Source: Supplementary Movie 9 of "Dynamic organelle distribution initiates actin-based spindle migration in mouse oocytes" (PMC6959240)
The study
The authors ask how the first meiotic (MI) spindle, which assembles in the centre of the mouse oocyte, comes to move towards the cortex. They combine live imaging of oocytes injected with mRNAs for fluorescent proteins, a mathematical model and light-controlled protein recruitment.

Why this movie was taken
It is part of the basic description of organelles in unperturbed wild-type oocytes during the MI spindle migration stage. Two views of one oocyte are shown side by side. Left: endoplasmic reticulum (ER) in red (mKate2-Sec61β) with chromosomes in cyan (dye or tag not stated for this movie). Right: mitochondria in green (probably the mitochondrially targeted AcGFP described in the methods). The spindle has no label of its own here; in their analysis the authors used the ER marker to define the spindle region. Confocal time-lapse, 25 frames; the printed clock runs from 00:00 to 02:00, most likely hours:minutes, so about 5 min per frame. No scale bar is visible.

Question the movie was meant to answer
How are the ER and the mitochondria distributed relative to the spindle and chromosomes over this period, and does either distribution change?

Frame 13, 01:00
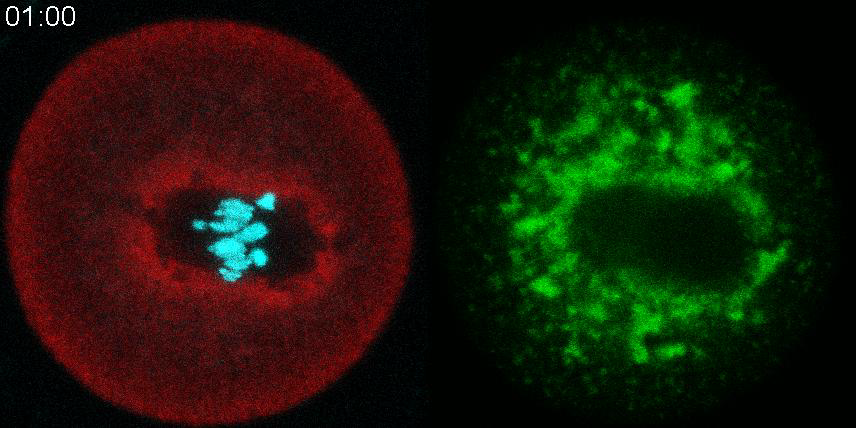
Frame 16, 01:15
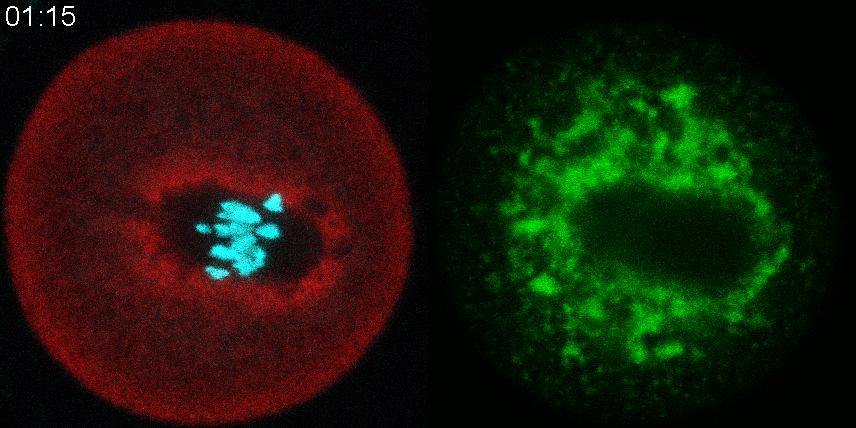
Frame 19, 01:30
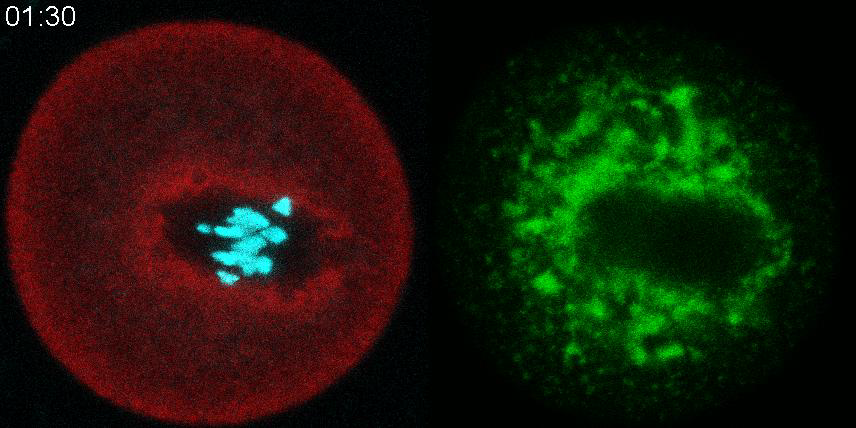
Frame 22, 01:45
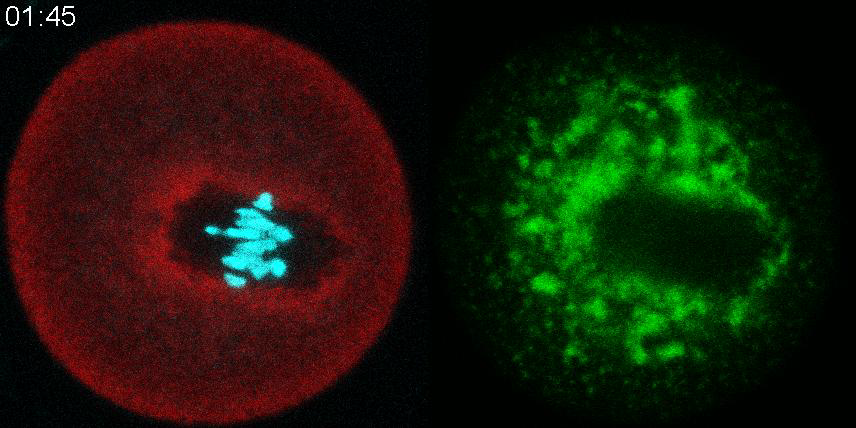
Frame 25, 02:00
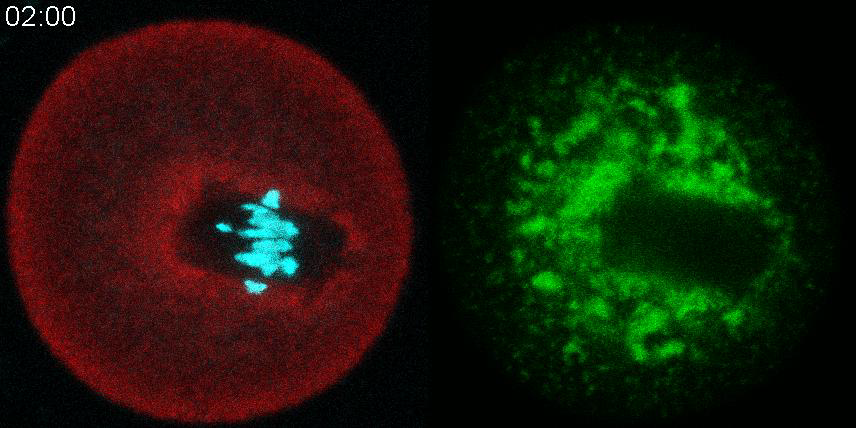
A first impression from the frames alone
Mitochondria refill the space the spindle vacates while distant clusters stay fixed. Seen: as the ER-lined spindle region advances, dense mitochondria stay against its trailing end and occupy the vacated zone. Landmark clusters elsewhere, such as the hooked one beyond one long flank, hardly move. The rearrangement is therefore confined to a layer around the spindle, not a cell-wide flow. Known: formin-2-dependent actin accumulates around and behind migrating MI spindles. Inference: mitochondria may be carried or pushed in by that local actin, or may be drawn passively into the space. Either way the trailing pole is where organelle movement is concentrated.

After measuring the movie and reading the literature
Mitochondria follow the moving spindle from behind
In one mouse egg measured against its outline, and less securely in a second, mitochondria behind the off-centre-moving spindle creep forward into the space it leaves, lagging behind it rather than moving backwards; what moves them was not tested.

Two limits first. The needed negative control came out against a simple reading: in Movie 14, where the spindle hardly migrates, rear patches still move forward, up to 0.62+-0.16 px/frame. And the tests of cause (actin label, photoactivated mitochondria, stacks, formin-2 loss) cannot be run on these files.

During meiosis I the mouse spindle leaves the cell centre, ringed by ER and then mitochondria. In Movie 9, one oocyte registered to its outline, chromosomes advance 2.3 px per 5-min frame in the second hour and the mitochondrial edge behind them follows by 32 px. Patches move with the spindle at 0.83 px/frame 15-30 px behind that edge and 0.35 at 80-100 px; far flanks read -0.10 and -0.22. So refilling is real, but it is a broad graded motion, not a thin layer. The hook cluster moves about 2 px in frames 14-25, yet another cluster moves 5.4 px. The front also thins, and its patches drift forward, 0.26+-0.17.

Movie 13, probably the control-siRNA oocyte, agrees in sign: all four rear bins are forward (0.82-1.36 px/frame, 0.25-0.40 of chromosome speed), sides 0.17-0.18. But it was not registered; its centroid estimate drifts about 0.5 px/frame the same way, the bins do not decay with distance, and one front bin (1.60) outruns them. I therefore count 1 of 1 registered oocyte, with 1 weaker repeat.

The paper already shows the rear build-up: Fig. 3l is this oocyte, and Fig. 3m and Supplementary Fig. 4 plot six. Its Discussion says mitochondria 'move in the direction opposite to spindle movement' and infers a counter force. The published ratio is relative to the spindle. In this oocyte the net rear motion in the cell frame is forward, only slower; 'opposite' holds in the spindle's frame. This does not refute pushing, since a force on a viscous load can coexist with net following. The paper's simulation fills the vacated space too, while its mitochondrial centroid goes back.

Mechanism is untested. Passive closure of cohesive cytoplasm (about 50%) is my preferred reading; actin- and myosin-Vb-dependent gathering toward the spindle (about 35%) would also explain Movie 14. One plane is shown, the rear corridor's signal rises about 40%, more than the front loses, and the cavity outline shrinks, so out-of-plane entry or tilt contributes to an unknown extent. What is left as new is small: the direction of rear patches in the cell frame, in one cell, against a published phrase.

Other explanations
1. Inward gathering toward the spindle by actin and myosin Vb (about 35%). For: source shows peripheral accumulation needs FMN2 nucleation and is reduced by myosin Vb tail; Movie 14's rear motion without much migration; convergence at rear corners here. Against: front patches in Movies 9 and 13 move outward, with the spindle. Not separated from passive closure.
2. Focal change or tilt as the main cause (about 10%). For: mitochondrial cavity area falls 10,077 to 8,098 px in frames 13-25; rear signal rises. Against: landmark shapes persist; authors state that the whole spindle was in focus in this replacement movie. One plane cannot exclude it.
3. Net backward motion of rear mitochondria in the cell frame (about 5%). Against: all six distance bins are forward. A backward force on material that still follows is not excluded.
4. Patch-tracking edge bias: affects windows close to the edge, not those 30-100 px behind.
5. Whole-cell drift: removed in Movie 9; not removed in Movie 13. A weak backward flow on one flank in Movie 9 (-0.22+-0.05) is possible, so some return flow is not excluded.

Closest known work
PMC6959240 (source, opened) is the nearest: same oocyte, same back-rich, front-poor outcome. Left as new: direction of rear patches in the cell frame, forward in 1 registered oocyte.
PMC11095938 (FMNL2, opened by keyword): formin depletion clumps mitochondria; no motion behind the spindle in passages read.
PMC6168559 (opened by keyword, no match).
PMC4966953 (streaming forces in worm embryos and mouse oocytes; abstract only).
From memory, unchecked: Dalton and Carroll 2013; FitzHarris 2007; Yi 2013. The source says its ref. 31 had seen these organelle changes; I did not read it, so prior report of the forward motion is not excluded.

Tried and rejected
Drift in Movie 9 (registered). Bleaching or saturation (green mean 32.4 to 34.0; at most 1 pixel at 250 or above) and duplicated frames (frame differences 6.24-7.56): a check.
Came out against or unclear: Movie 14 as negative control; its cavity edge also shrinks, -64 to -28 px in the last 30 min, chromosomes move 11.9 px in the last hour. Movie 13: rear bins 0.86+-0.27, 1.36+-0.29, 1.12+-0.22, 0.82+-0.21, slowest near the spindle and far away, so no simple decay; front bins 0.54+-0.24 and 1.60+-0.30, the latter faster than any rear bin; all patches +0.62+-0.18; rear inner edge first goes back, -95 to -118, then to -55. Its glow centroid moves about 15 px with the spindle over the hour (about 0.5 px/frame); subtracting it leaves about 0.35, 0.85, 0.61 and 0.31, so the nearest and farthest bins become weak, and sides about -0.3.
Not run: actin probe, photoactivation, z-stacks, knockout flow, registration of Movie 13.

